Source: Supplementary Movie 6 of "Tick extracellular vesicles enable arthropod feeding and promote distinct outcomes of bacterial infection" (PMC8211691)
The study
The authors collect extracellular vesicles released by cultured tick cells and tick salivary glands, characterise them, and test what they do in tick feeding and in bacterial infection of mice. To study vesicle release they use RNA interference against two tick SNARE genes, synaptobrevin 2 and vamp33.

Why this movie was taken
It is a nanoparticle tracking analysis (NanoSight) recording of vesicles purified from Ixodes scapularis ISE6 cells transfected with scrambled RNA for synaptobrevin 2, the control for the silencing treatment. After 24 h of transfection the cells released vesicles into vesicle-free medium for 18 h; these were purified by centrifugation, 0.22 µm filtration and ultracentrifugation, and resuspended in PBS. No cells are in view. The method records light scattered by particles moving in liquid; no fluorescent marker is described. Single greyscale panel, 640 by 480 pixels, 240 frames. No clock or scale bar is printed; frame interval and scale are not stated.

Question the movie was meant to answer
How many particles are in the control sample, and what sizes are they, judging from how they move?

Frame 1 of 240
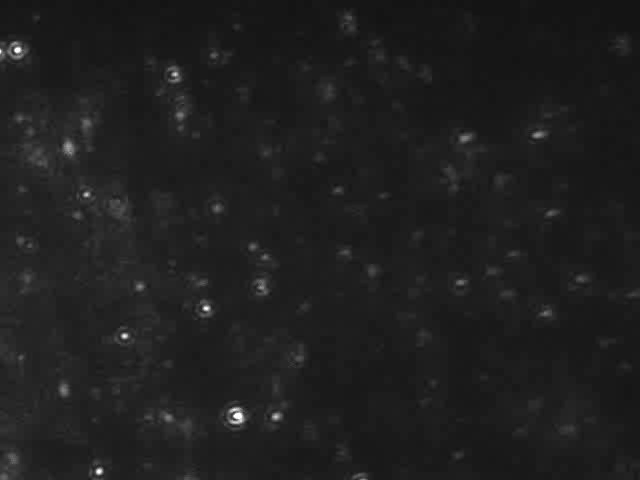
Tick ISE6 cells released the particles suspended here. In animal cells generally, extracellular vesicles either bud from the plasma membrane or, as exosomes, form inside multivesicular endosomes and escape when those endosomes fuse with the cell surface. Vesicle SNAREs such as synaptobrevin 2 pair with SNAREs on the target membrane and pull the two bilayers together, so losing one could alter vesicle output. These cells received scrambled RNA, so their release machinery should be intact and this sample sets the baseline for the silenced one.

The purified vesicles no longer have any cellular activity driving them; water molecules jostle them, and smaller ones should diffuse faster. Tracking that wandering gives hydrodynamic size, while counting gives concentration.

At the start, the suspension holds many dozens of separate scatterers, well dispersed rather than massed into large clumps. A few scatter intensely and many are barely detectable, which suggests a mixed population in size, composition or both, since scattering rises steeply with diameter. Depth in the light sheet also alters brightness, and the rings are diffraction, not membranes. Scatter alone cannot separate vesicles from co-purified protein aggregates, and one frame gives neither diffusion nor size.

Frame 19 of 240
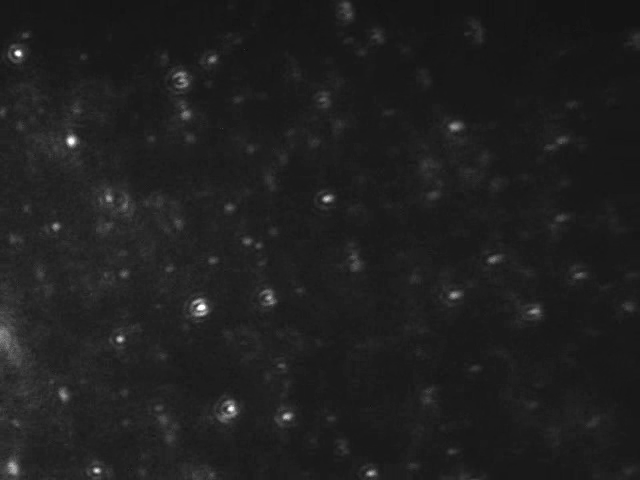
The tick-cell vesicles and any co-purified particles are diffusing independently, pushed about by water molecules. Two bright neighbours near the bottom moved in opposite directions sideways. Another pair above them also diverged, one slightly left and the other down and right. Such uncoordinated steps argue against strong bulk flow, and the average shift of all traceable particles is no larger than chance would give.

The brighter particles can be followed throughout and end close to where they began, but a random walk often doubles back, so this alone does not show that they are large. Many faint ones cannot be matched reliably; they may be smaller and faster, or simply leaving the focal depth.

Particles probably also move in depth: one near the centre brightened and gained rings. The large particle near the bottom behaves differently, since its light jumps up and down from one frame to the next while it hardly moves sideways. Drift in depth should be slower than that, so tumbling or interference is more plausible. This weakens my earlier use of brightness as a hint of mixed sizes. I see no clear aggregation or change in abundance, so the control suspension appears stable over this interval. Actual sizes need the frame interval, scale, temperature and viscosity.

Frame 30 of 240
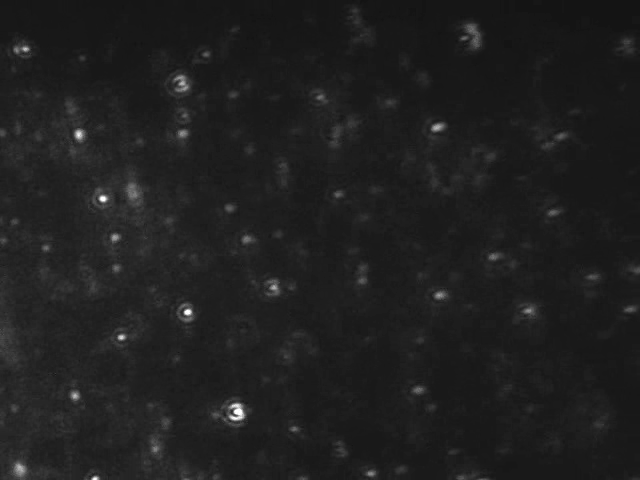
The released particles keep diffusing as separate bodies, with no sign of clumping. Two that nearly overlapped on the left moved apart until their gap had roughly doubled, one sharpening while the other blurred. They were therefore probably neighbours at different depths, not a stuck pair that would be sized as one large vesicle.

The traceable bright particles moved by unequal amounts in many directions. Two on the right went opposite ways, and their steps nearly cancel overall, strengthening the case that thermal motion outweighs common drift here.

The large particle near the bottom kept fading and recovering strongly within a frame or two, too fast for a drift through focus at the pace it moves sideways, while one near the centre dimmed. Whatever the cause, such changes alter who is detectable without changing concentration, and I see no real change in abundance.

Sizing needs mean squared displacement averaged over many steps, because a single interval of a random walk says little about how fast a particle diffuses.

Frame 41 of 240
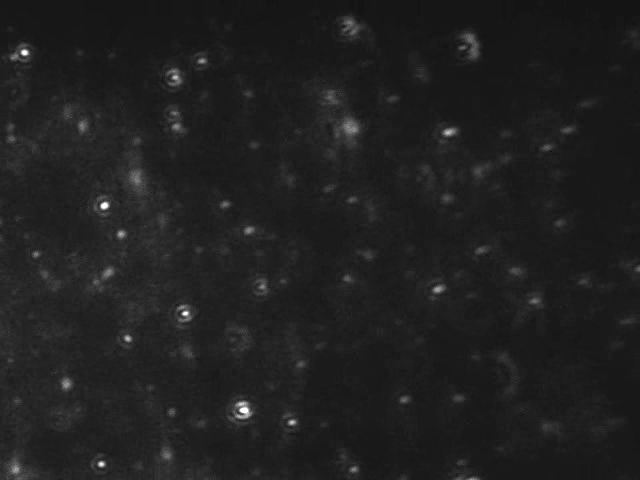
The purified particles are still wandering independently, and even close encounters are not ending in visible sticking. On the upper left, two of them merged into a single bright spot midway through, then resolved again as two. They were probably crossing along the line of sight, though brief contact cannot be excluded. A tracker could still count such a crossing as one particle or swap their identities.

Displacements of traceable bright particles again point in scattered directions and nearly cancel, so thermal motion still dominates. Some barely moved while others went several times farther, but a single interval cannot convert that into size.

The large particle near the bottom again dimmed and recovered within a few frames while hardly moving sideways. Diffusion in depth should be about as slow as sideways motion, so tumbling of an irregular particle or interference with a neighbour's scattered light remains the more plausible cause. Its brightness is a poor guide to size. Abundance shows no clear change.

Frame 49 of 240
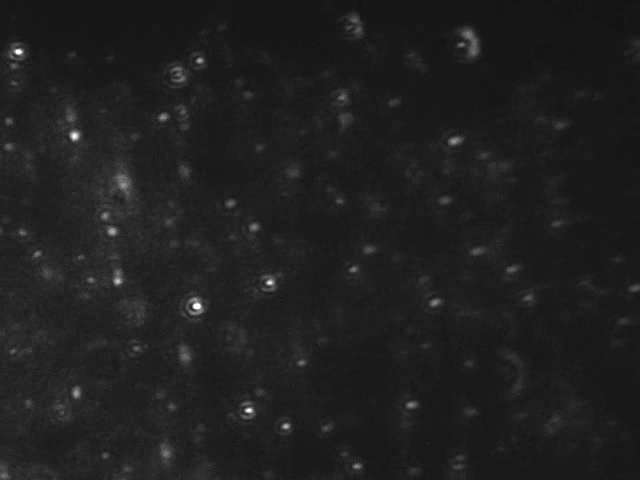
The purified particles keep diffusing separately, and a stacked pair among the upper-left particles is now side by side and farther apart, so these two were probably never bound. Steps of the traceable particles still scatter in direction, leaving only a slight net drift that is small beside most individual moves.

Scattering changes on two timescales. A bright particle near the lower centre almost vanished for one frame while its right-hand neighbour flared, then the two reversed. Because they changed oppositely, fluctuating illumination cannot explain it; tumbling of irregular particles or interference remains possible. By contrast, one particle to their lower left faded over several frames into faint rings, and a hazy one in the upper centre lost most of its signal, as expected for slow movement in depth.

Fading particles can cut tracks short, making their size estimates less certain, and detection at any instant misses some particles. I see no sustained change in abundance, so the control baseline appears stable.

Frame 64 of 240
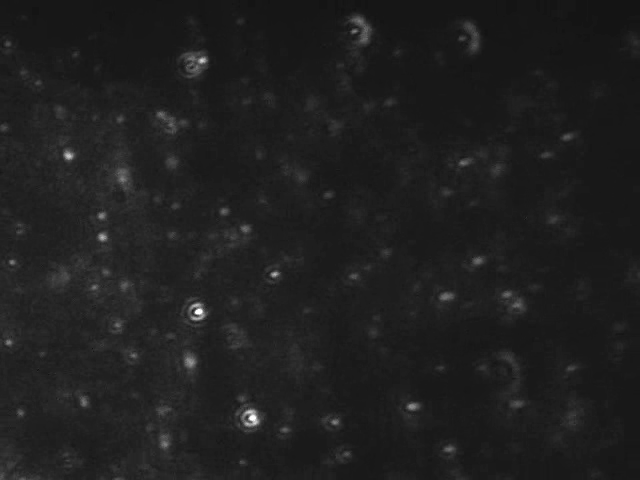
The tick-cell particles are still moving independently, but chance approaches have created two close pairs, each a possible counting error. In the upper left, a broadly ringed particle moved up and toward its compact neighbour until they overlapped, and they are still together several frames later. Their different focus suggests different depths, though brief contact cannot be excluded. On the right, two particles about a pair-spacing apart drew together as one moved well downward and the other sideways.

Displacements of the traceable particles vary widely, from almost none to several particle widths. Their average shift is about a third of one typical particle's frame-to-frame step, no more than chance would give, so no flow needs to be invoked.

The two brightest particles in the lower centre first dimmed together, then fluctuated out of step, and both are now bright. That weakens my use of opposite changes elsewhere as evidence for interference between neighbours; each may simply fluctuate independently. One bright particle faded gradually at the upper-left edge, but overall abundance shows no clear change.

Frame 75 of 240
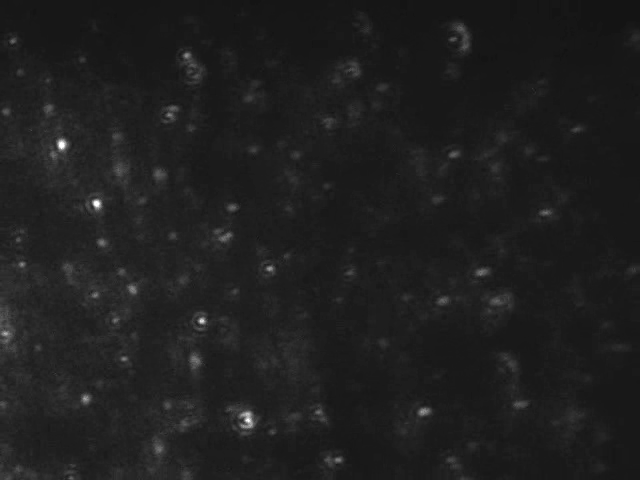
The purified tick-cell particles are separating again by thermal motion, which resolves one of the doubtful pairs. The upper-left particles stayed overlapped through most of the interval, then parted into a compact spot and a distinct ringed one. They were probably at different depths, although a brief contact remains possible. The close pair on the right has instead blurred into one hazy patch, so whether it is overlap or attachment remains open.

Traceable particles went mostly up and left in some places and down or right in others, with almost no net vertical shift, which fits thermal motion better than sedimentation or flow.

Detectability still changes particle by particle. One of two stacked particles at mid-left brightened and gained rings while its lower partner faded and partly returned; the ringed one in the lower centre weakened overall. Counting therefore needs averaging over many frames. Overall abundance shows no clear change.

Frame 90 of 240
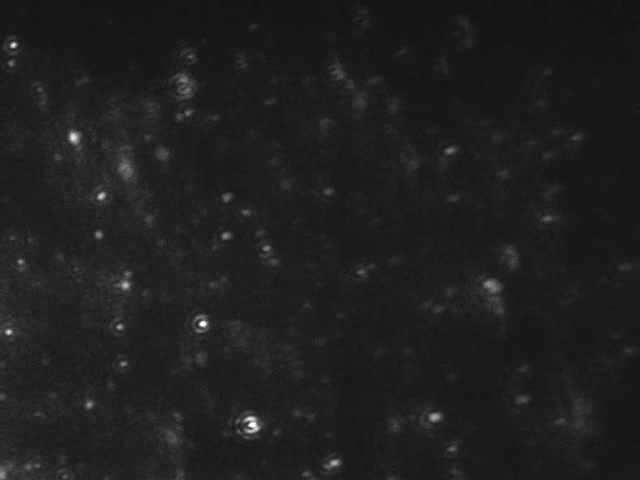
The purified tick-cell particles keep meeting by chance and parting again, which argues against strong attraction between them. Two small mid-left particles merged into one bright spot midway through, then resolved as two. Above them, another stacked pair drew clearly closer before its gap returned to about the starting distance. The upper-left compact and ringed particles are now farther apart, making stable attachment there unlikely. The hazy patch on the right remains unresolved, and a compact neighbour has moved down into it, so sizing or counting there would be unreliable.

Several mid-left particles moved upward while several lower ones shifted slightly down and right, so no single drift direction explains the motion.

The large crescent-like scatterer at the upper right stayed visible until the last few frames, then nearly vanished in place. Tumbling or slight defocus could do this; I would not call it vesicle rupture. Overall abundance shows no clear change.

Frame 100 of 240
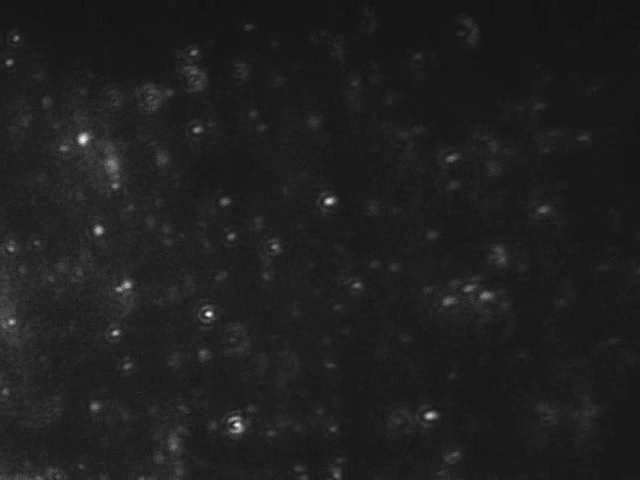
The purified tick-cell particles are still spreading by thermal motion, and the doubtful patch on the right now resolves into three compact spots beside fading haze. It was therefore at least partly several particles superimposed, which a tracker could undercount or size as one large vesicle.

One mid-left pair, which I counted earlier as parting, is a weaker example than I thought: its two spots stayed close while their relative orientation changed, merging once in between. They could be loosely tethered or just slow to separate. Touching vesicles small enough to pass a 0.22 µm filter would probably look like one spot, so the visible gap does not favour direct contact.

The crescent-like scatterer recovered fully within two frames of its near-disappearance, which rules out rupture as the reason for that fading. It then dimmed again and stayed faint but present for the rest of the interval. Traceable particles moved in mixed directions, and abundance shows no clear change.

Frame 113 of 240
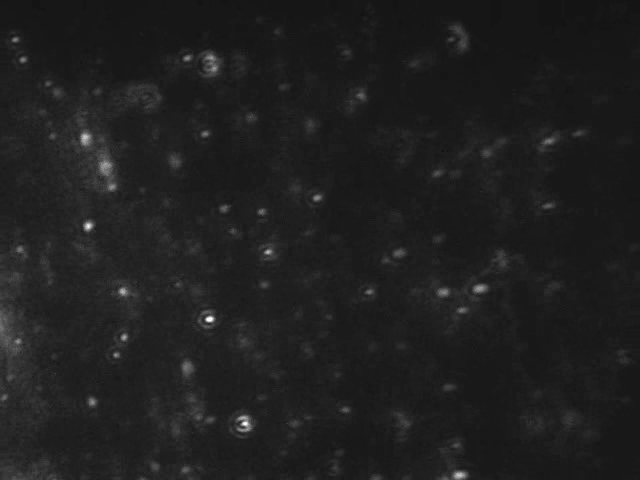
The purified tick-cell particles keep diffusing independently, and former neighbours sometimes meet again, as random walkers often do without any attraction. In the upper left, the ringed particle moved up and right, partly overlapped its compact neighbour, then ended beside it at about the starting distance, much brighter. On the right, the middle of the three resolved particles closed on its right-hand neighbour, then came out below it, so the former hazy patch was probably not a bound cluster.

The mid-left pair is the exception: its two spots merged for several frames, briefly reopened, and are one compact spot again. This keeps loose tethering possible, though near-overlap at different depths would also do it.

The bright particle at the lower right walked steadily up and right while fading, several times farther than the ringed lower-centre particle moved. That fits drifting out of focus, but one trajectory cannot give its size. Other particles moved in mixed directions, and abundance shows no clear change.

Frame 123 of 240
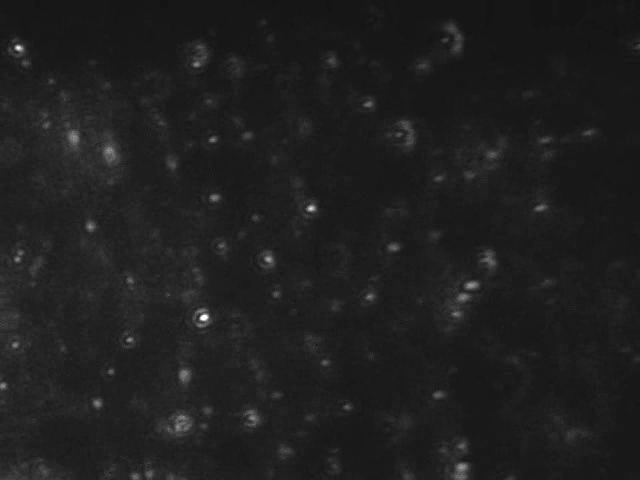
The tick-cell particles are still being carried by thermal motion through the plane of best focus, changing which ones can be counted. A hazy patch in the upper centre sharpened progressively into a crescent, matching the older one at the upper right, and both open the same way. The shape is therefore probably how this optical system renders a defocused particle. That does not explain why the older one's signal still jumps from frame to frame, so tumbling remains possible for the flicker.

The mid-left pair opened into two stacked spots, then both faded. Fading together fits similar depths, so loose tethering remains unresolved. Just below, another pair roughly doubled its spacing, while the compact and ringed upper-left particles overlapped again and are hard to separate.

On the right, the left member of the trio moved toward its bright neighbour, leaving three closely spaced spots in a slanting row. They remain resolvable, so this is crowding rather than demonstrated aggregation. Overall abundance shows no clear change.

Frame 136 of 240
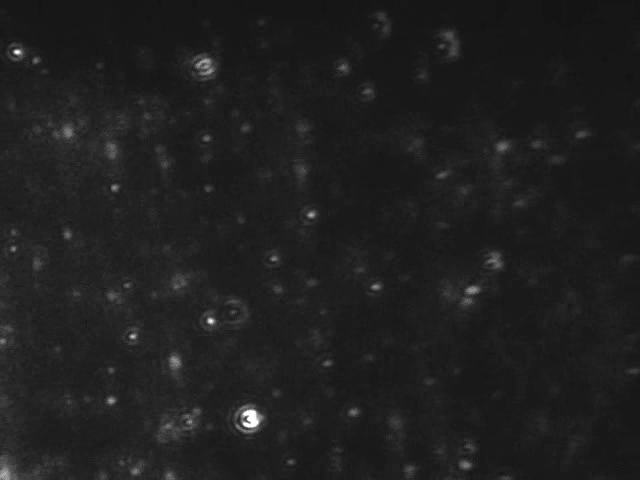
The purified tick-cell particles are still jostled independently, while changes in their scattering keep altering which are countable. The large particle near the bottom flared, almost vanished and flared to its brightest, with little sideways movement. Drift through focus should be slower, so tumbling of an irregular particle or interference is more plausible; its brightness cannot be read as size or growth.

By contrast, a ringed particle emerged gradually in the lower centre, beside a bright flickering neighbour, and another crescent appeared at the top as the recently sharpened one dissolved into haze. Both crescents at the top open the same way, supporting my optical reading of that shape.

The upper-left pair briefly offset sideways, then collapsed into one bright ringed pattern, so its members cannot now be counted separately. On the right, one member of the slanting row faded to haze while the other two kept nearly the same spacing; brief co-movement does not establish binding. Overall abundance shows no clear change.

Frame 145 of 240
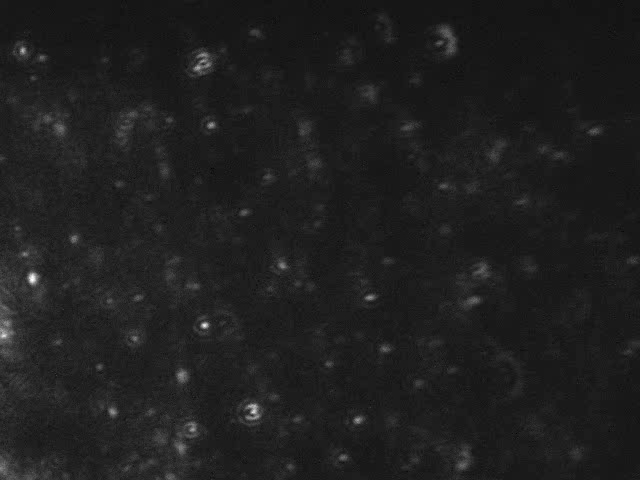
The purified tick-cell particles continue to diffuse, and several share the same "3"-like scattering pattern. The large particle near the bottom and the upper-left ringed particle have shown it for much of the recording, and a smaller one to the left of the large particle shows it now, so it is probably an optical signature of slight defocus or aberration, not vesicle structure. The large particle dimmed sharply and partly recovered within a few frames, with its pattern still present; that flicker remains unexplained, and irregular shape is not established.

In the upper-left pair, a compact spot briefly emerged beside the ringed pattern before they overlapped again, so two particles probably persist there. On the right, two spots of the slanting row blurred into one elongated spot while the third moved closer and dimmed, again preventing separate counting.

Many lower particles shifted downward, but the large one and some upper particles moved upward. Weak local drift is possible, but uniform sedimentation does not fit. Some particles faded as others brightened, with no clear change in abundance.

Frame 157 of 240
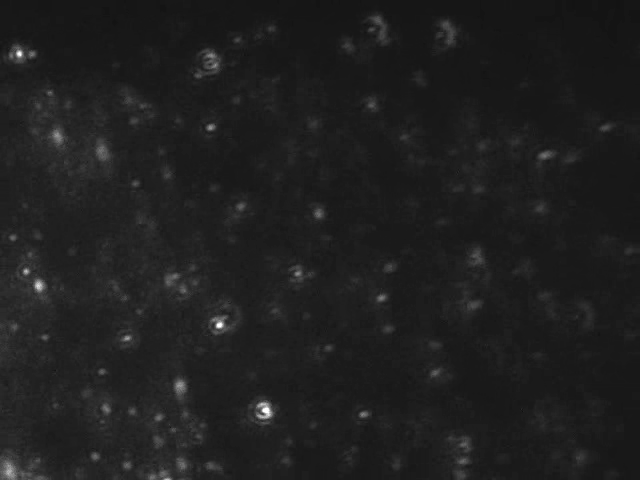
The purified tick-cell particles are still being rearranged by thermal motion, bringing some together and pulling others apart with no visible clumping. Left of centre, the compact particle moved right into the pattern of its faint ringed neighbour, making a new overlap that could confuse a tracker. On the right, the slanting row opened up, and the vertical pair below it widened. At the upper left, a compact spot now stays visible below the ringed one, supporting two particles there.

The large particle near the bottom nearly vanished and recovered within several frames. A smaller mid-left particle also brightened sharply and faded while barely moving sideways, so this flicker is not peculiar to one scatterer. Both could reflect tumbling, interference or a short excursion through a thin sheet of light, and neither shows a change in size.

Several lower particles shifted right, but others moved left or hardly at all, so any drift is weak. I see no clear change in abundance.

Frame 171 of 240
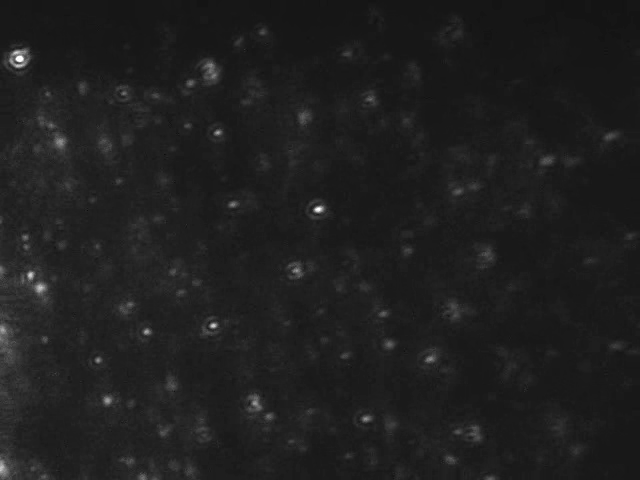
The purified tick-cell particles keep diffusing as separate bodies, and movement in depth is now changing the count as much as sideways motion. Left of centre, the faint ringed particle faded away over several frames while its compact neighbour stayed sharp, so the two were probably overlapping at different depths. Both crescent-shaped scatterers at the top also dissolved nearly in place, as expected if they defocused further, while a central particle became bright and ringed. The large particle near the bottom weakened partway through and stayed weak to the end of the interval, on top of its usual flicker; a lasting fall of this kind fits a shift in depth.

In the upper-left pair, the ringed member moved down and the compact one down and left, leaving them clearly resolved. The topmost left particle absorbed its small neighbour's spot, a new overlap rather than evidence of fusion. At mid-left, one neighbour flared as two particles drew close, then dimmed as they separated; interference is possible.

Several lower-left particles moved upward while upper ones moved slightly down, again arguing against uniform sedimentation. Overall abundance shows no clear change.

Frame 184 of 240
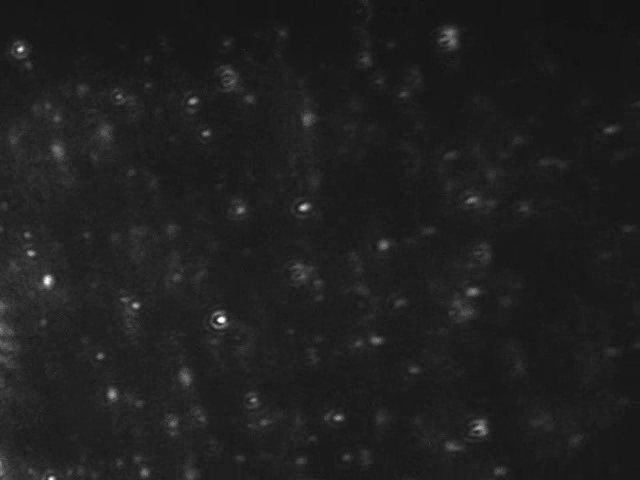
The purified tick-cell particles keep random-walking, and several overlaps are resolving. The topmost left particle dimmed sharply and recovered, with its small neighbour visible again just below, so that overlap was not fusion. In the nearby pair, the compact member moved down while the ringed one moved right, roughly doubling their gap. This makes stable attachment there very unlikely.

Several central particles moved left, one in the lower centre quite steadily, while some lower-left particles moved up and right. Local drift could contribute, so one directional run should not be read as fast diffusion of a small vesicle.

At mid-left, the lower of two neighbours brightened as the other moved away; proximity therefore need not explain the earlier flare, weakening my interference suggestion. One hazy scatterer at the upper right sharpened again into a "3"-like pattern, while the ringed particle just below the bright central one dissolved toward haze, as expected for exchange through focus. The large particle near the bottom stayed faint throughout, and its "3" shrank to a compact, ringed spot; one particle showing both patterns supports defocus as the source of the "3". Overall abundance shows no clear change.

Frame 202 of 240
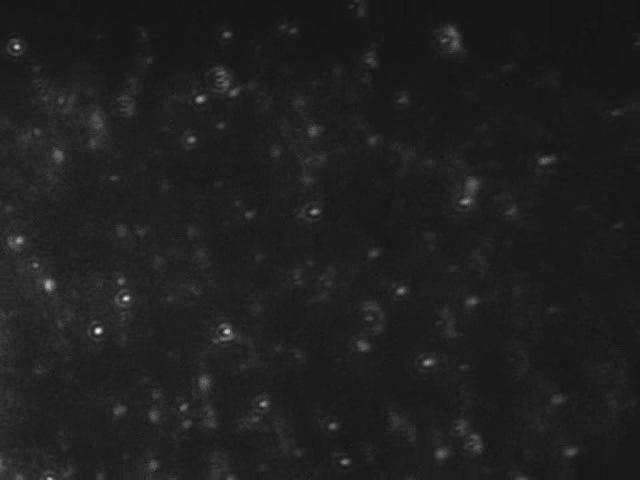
The purified tick-cell particles keep moving by thermal agitation, and another apparent merger has come apart. Two small neighbours left of centre became stacked, collapsed into one bright spot, then separated again with the lower one sharp and ringed. Just below and to their left, a faint particle brightened and climbed, while the bright ringed one to their right dimmed and shifted slightly down. In the upper left, two compact particles moved in opposite sideways directions. Random motion again outweighs shared drift.

A ringed particle farther left first brightened, then spread into a weak "3"-like pattern. Seeing both patterns in what appears to be one particle strengthens my defocus explanation. The "3"-like scatterer at the lower right dimmed early, moved downward and recovered only briefly, so departure from best focus is plausible there. The large particle near the bottom, still compact and weaker than it was early in the recording, flared for about one frame and faded almost in place; that fast flicker remains unexplained. Overall abundance shows no clear change.

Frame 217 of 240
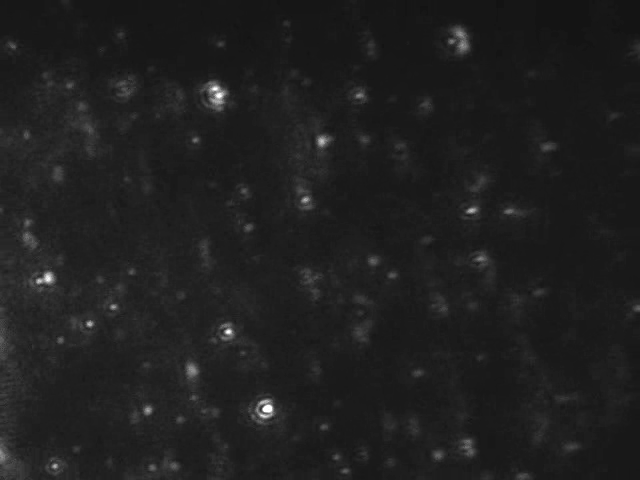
The purified tick-cell particles are still meeting and parting by thermal motion, with no lasting aggregation visible. The two small neighbours left of centre roughly doubled their separation as the lower one moved left and dimmed, so their earlier merger was probably an overlap. Farther left, a faint particle moved down past its bright neighbour's upper edge and ended beside it, still resolved.

The upper-left compact and ringed particles, recently well apart, overlapped again and now form one intense pattern. Their repeated separations still favour re-encounters over binding, but a tracker could count them as one, and the added brightness may come from superimposed scattering or improved focus, not vesicle fusion.

The large particle near the bottom regained much of its lost signal over the interval, probably by moving back in depth, and at the end more than doubled in brightness from one frame to the next while barely moving sideways. Such a jump cannot be growth; tumbling or uneven illumination in depth remains possible. Other particles moved in mixed directions, and abundance shows no clear change.

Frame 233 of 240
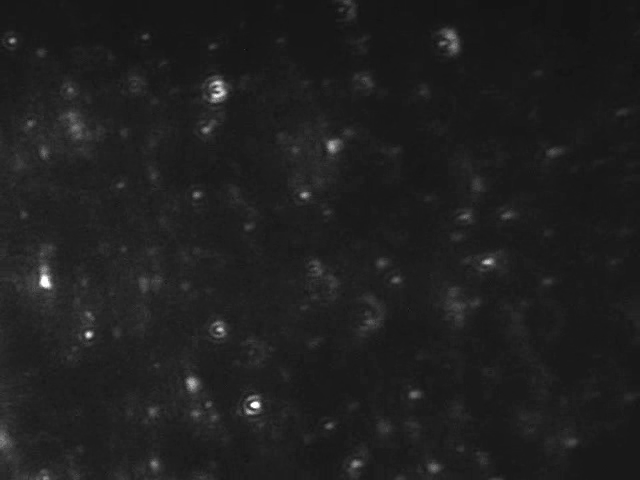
The purified tick-cell particles are still diffusing independently, and chance encounters again dominate what can be counted. At mid-left, a side-by-side pair closed into one very bright spot, which then elongated vertically; overlap is likely, but the interval ends before it can be told from attachment. To its lower right, two sharply focused particles drew together, one above the other, yet stayed resolved as the upper one dimmed.

In the upper left, a compact spot repeatedly emerged beside the "3"-like pattern before only that pattern remained, so two particles probably still overlap there.

The large particle near the bottom dimmed to about a quarter within two frames, was bright again on the next, and kept fluctuating to the end with modest leftward movement, confirming that its brightness does not track size. A hazy neighbour spread into a broad crescent opening the same way as those at the top, supporting defocus.

Directions remain mixed and abundance shows no clear change, so the control sample looks stable, but its sizes still need calibrated tracks.

